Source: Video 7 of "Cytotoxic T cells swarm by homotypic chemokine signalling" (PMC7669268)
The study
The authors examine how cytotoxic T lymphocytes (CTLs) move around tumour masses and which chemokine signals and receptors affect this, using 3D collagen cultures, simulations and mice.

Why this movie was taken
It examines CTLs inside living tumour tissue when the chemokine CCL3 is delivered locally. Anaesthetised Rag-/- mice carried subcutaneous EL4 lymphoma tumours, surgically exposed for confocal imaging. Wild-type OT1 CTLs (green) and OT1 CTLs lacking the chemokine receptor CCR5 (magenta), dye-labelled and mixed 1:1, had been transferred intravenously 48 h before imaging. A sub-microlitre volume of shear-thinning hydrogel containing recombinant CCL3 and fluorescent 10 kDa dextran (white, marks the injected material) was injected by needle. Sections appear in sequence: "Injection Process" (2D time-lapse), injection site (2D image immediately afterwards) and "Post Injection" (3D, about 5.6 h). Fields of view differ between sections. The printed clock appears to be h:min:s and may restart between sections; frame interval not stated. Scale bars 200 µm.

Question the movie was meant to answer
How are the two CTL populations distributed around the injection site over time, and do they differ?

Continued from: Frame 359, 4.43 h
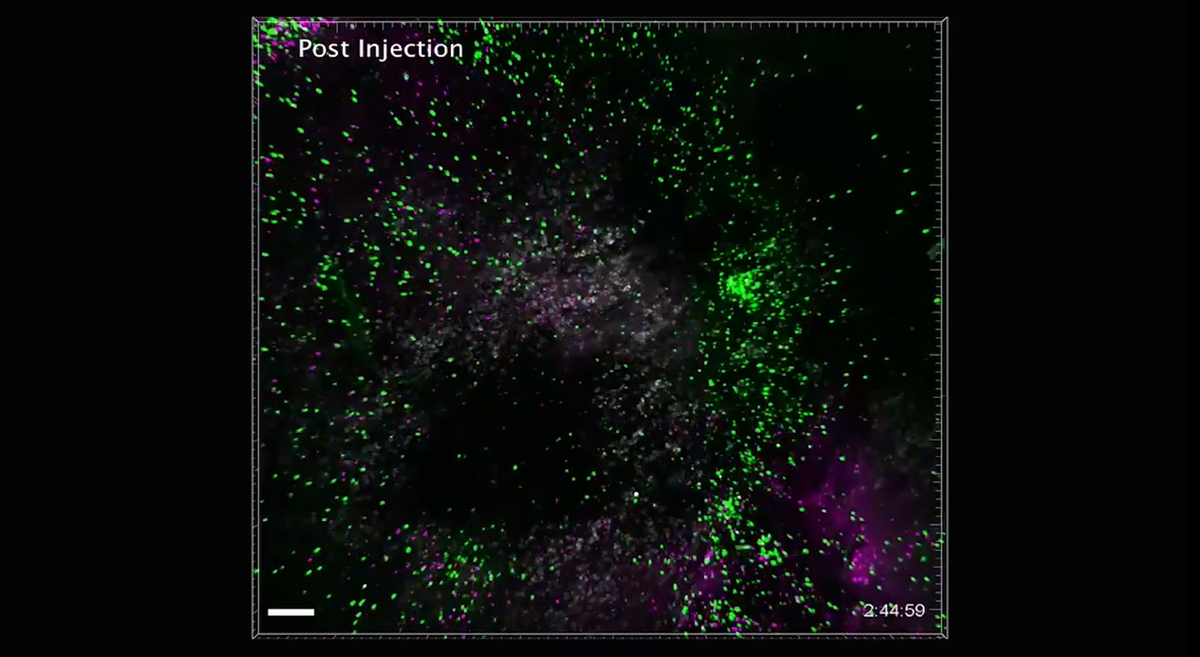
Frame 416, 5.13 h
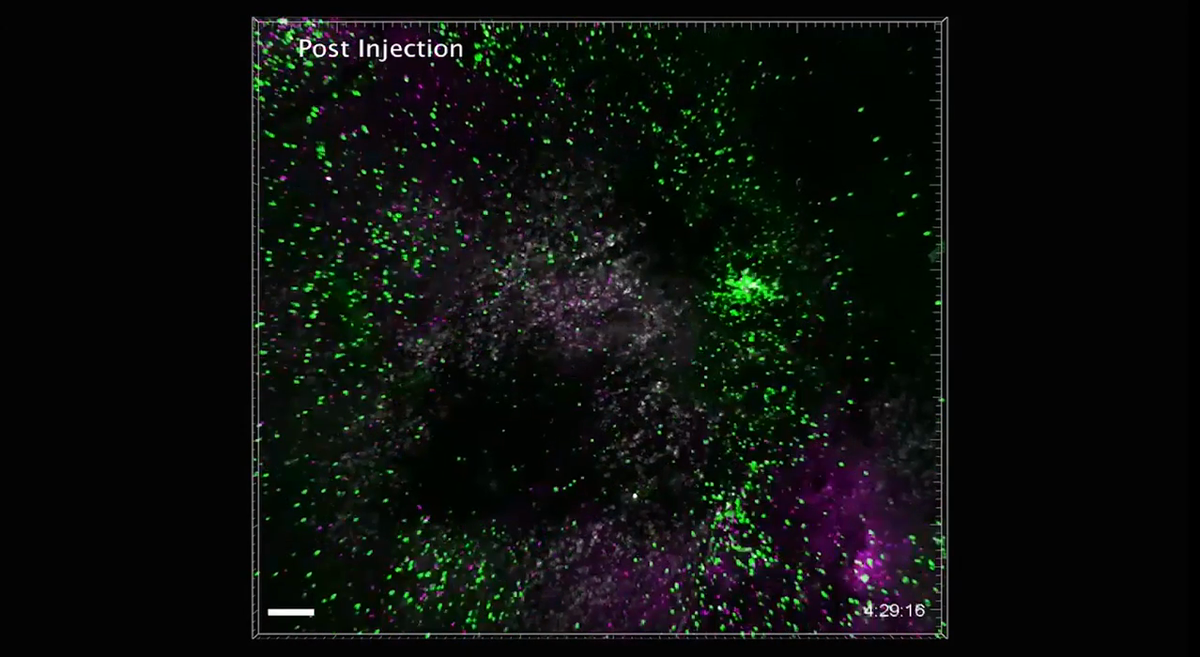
Wild-type CTLs keep adding to one dominant focus beside the CCL3 deposit. Over 104 min the main knot spreads from roughly 150-170 to 250 µm across and stays dense, shifting only about 20 µm, while the bright fleck near the gel moves about 10 µm. Growth without thinning argues against simple compression of existing cells, and the band just below becomes sparser, so neighbouring cells have probably crawled in and stayed. Such persistence fits self-reinforcing CCL3/CCL4 release if these CTLs are meeting antigen, which the movie doesn't show; trapped gel CCL3 or adhesion would also do.

The gathering isn't confined to this side. Wild-type cells rise from about 35 to 42 in the loose patch across the dextran-poor zone, and from about 75 to 95 along the deposit's far side, while stable outlying cells show no gain, so brighter detection alone can't explain it. CCR5-deficient dots stay level or fall in both places. The lower groups of the band instead loosen and regroup without steady growth.

CCR5-deficient dots remain rare in the main knot. In the distant lower corner, pale overlapping signal brightens within the knockout-channel focus. If that focus is cellular, CCR5 isn't essential for gathering everywhere; CCR1 or local retention could suffice. The dextran-rich core still gains neither population.

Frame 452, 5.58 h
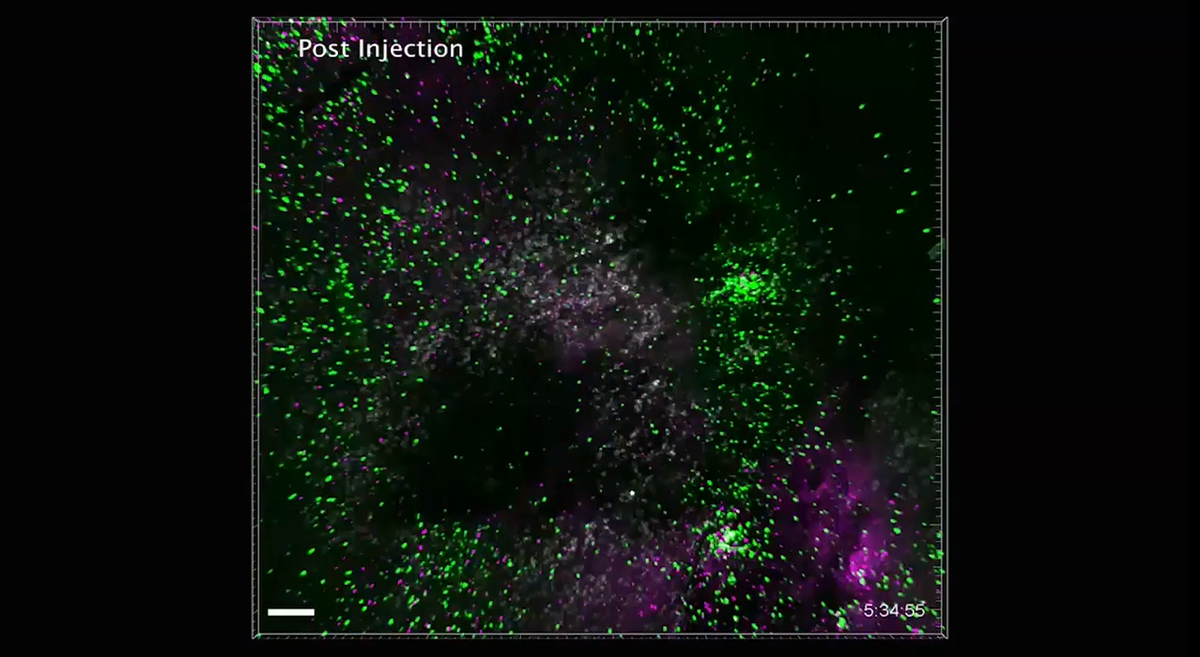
Wild-type CTLs form a second compact focus beside the CCL3 deposit, at the lower end of their band. Over 66 min, the loose lower group, about 250 µm long, draws together into a knot with a bright core roughly 100-150 µm wide, against a small immobile bar-like structure. Most of the tightening comes in the last 30-40 min. Apart from a brief whole-field shift of about 20 µm near 5:12, landmarks stay in place, so convergence by crawling, followed by retention, is likelier than drift.

The main knot stays in place but stops growing clearly, perhaps because arrivals now balance departures. Along the deposit's far side wild-type cells remain numerous, at about 100, and the loose patch across the dextran-poor zone keeps about 40.

A few discrete CCR5-deficient dots lie within and around the new knot, so these cells aren't excluded from it; its pale core may add overlapping genotypes or dextran. In the distant corner the pale signal fades somewhat while the knockout-channel haze stays bright, so the case for CCR5-independent gathering there is no stronger. The movie ends with mainly wild-type foci beside the gel, more wild-type cells beyond its far side and no gain in its core. This suggests CCR5 dependence without proving it.

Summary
CTLs that recognise antigen release CCL3 and CCL4 (PMC8442869), which CCR5 on other CTLs can sense, so in other work killers recruit more killers. Here a gel depot imitates that source in EL4 tumour tissue already holding both genotypes unevenly.

During injection (0:00:00 to about 1.5 min on the clock), pressure drove dextran hundreds of micrometres within seconds. The tissue stretched and recoiled, carrying wild-type and CCR5-deficient cells alike, far too fast for crawling.

After injection (clock restarted), smooth dextran haze thinned for about 75 min, while mottled gel persisted. CTLs in the band beside the deposit rearranged from the start, whereas outlying cells stayed still. Wild-type CTLs began crowding at one point in the band by about 0:41, formed a compact group by 1:01 and a dense knot by 2:45. It grew to about 250 µm by 4:29, then roughly plateaued. A lower focus formed near 1:43, loosened after 2:24, and a new one tightened there by 5:34:55. Wild-type cells also more than doubled along the deposit's far side and in a loose patch across the dextran-poor zone. Crawling followed by retention probably formed the foci, since landmarks barely moved. The dextran-rich core showed no net gain.

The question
The movie answers this partly. Wild-type CTLs end in two compact foci beside the deposit, while discrete CCR5-deficient CTLs remain scattered, rare in the main focus and few in the second (compare 0:41:12 with 5:34:55). The populations therefore differ in final distribution, consistent with CCR5-dependent recruitment.

They also differed beforehand: the injection-site image shows about 115 wild-type and 32 CCR5-deficient cells in the band, though similar totals across the field (322 and 279). The loose patch is a fairer comparison: it began with about 18 wild-type and 27 CCR5-deficient dots, and ended with about 43 and 14. However, detected CCR5-deficient dots fell by about 40% across the field, against about 25% for wild-type, so dye loss may exaggerate the difference. With one tumour, and no gel without CCL3 shown, neither CCL3 nor CCR5 can be proved as the cause. Injection-process frames show passive displacement, not recruitment.

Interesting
1. Wild-type CTLs gather in discrete foci outside the dextran core, starting within the first hour. This could be CTL-driven swarming rather than simple attraction to gel, but swarming would need antigen or another trigger, and whether this EL4 tumour carries OT1's antigen isn't stated; in the study's collagen cultures, CTLs ringed only cognate tumouroids. Confidence: high for the foci, low for the mechanism. Test: faster 3D tracking with calcium or CCL3 reporters, gel without CCL3, tumours with and without antigen, and CCL3/CCL4-deficient CTLs.

2. Knockout-channel haze in a distant lower corner strengthens from the first 10 min, and a bright focus grows within it between about 1:40 and 4:00. CCR5-deficient CTLs may be clustering at depth through CCR1 or local retention, or released dye may be accumulating. Confidence: high for brightening, low for cells. Test: swap dyes, use genetically encoded labels, section the tissue and block CCR1.

3. Wild-type CTLs rise from about 35 to 100 along the deposit's far side, while tissue above the gel loses about half its wild-type cells and a large dextran-poor zone stays CTL-poor. CTLs may be redistributing along tumour structure or entering from beyond the field. Unchanged counts of stable outlying cells argue against a detection gain alone. Confidence: high for the pattern, low for the cause. Test: depth-resolved counts with vessel, matrix and viability staining.

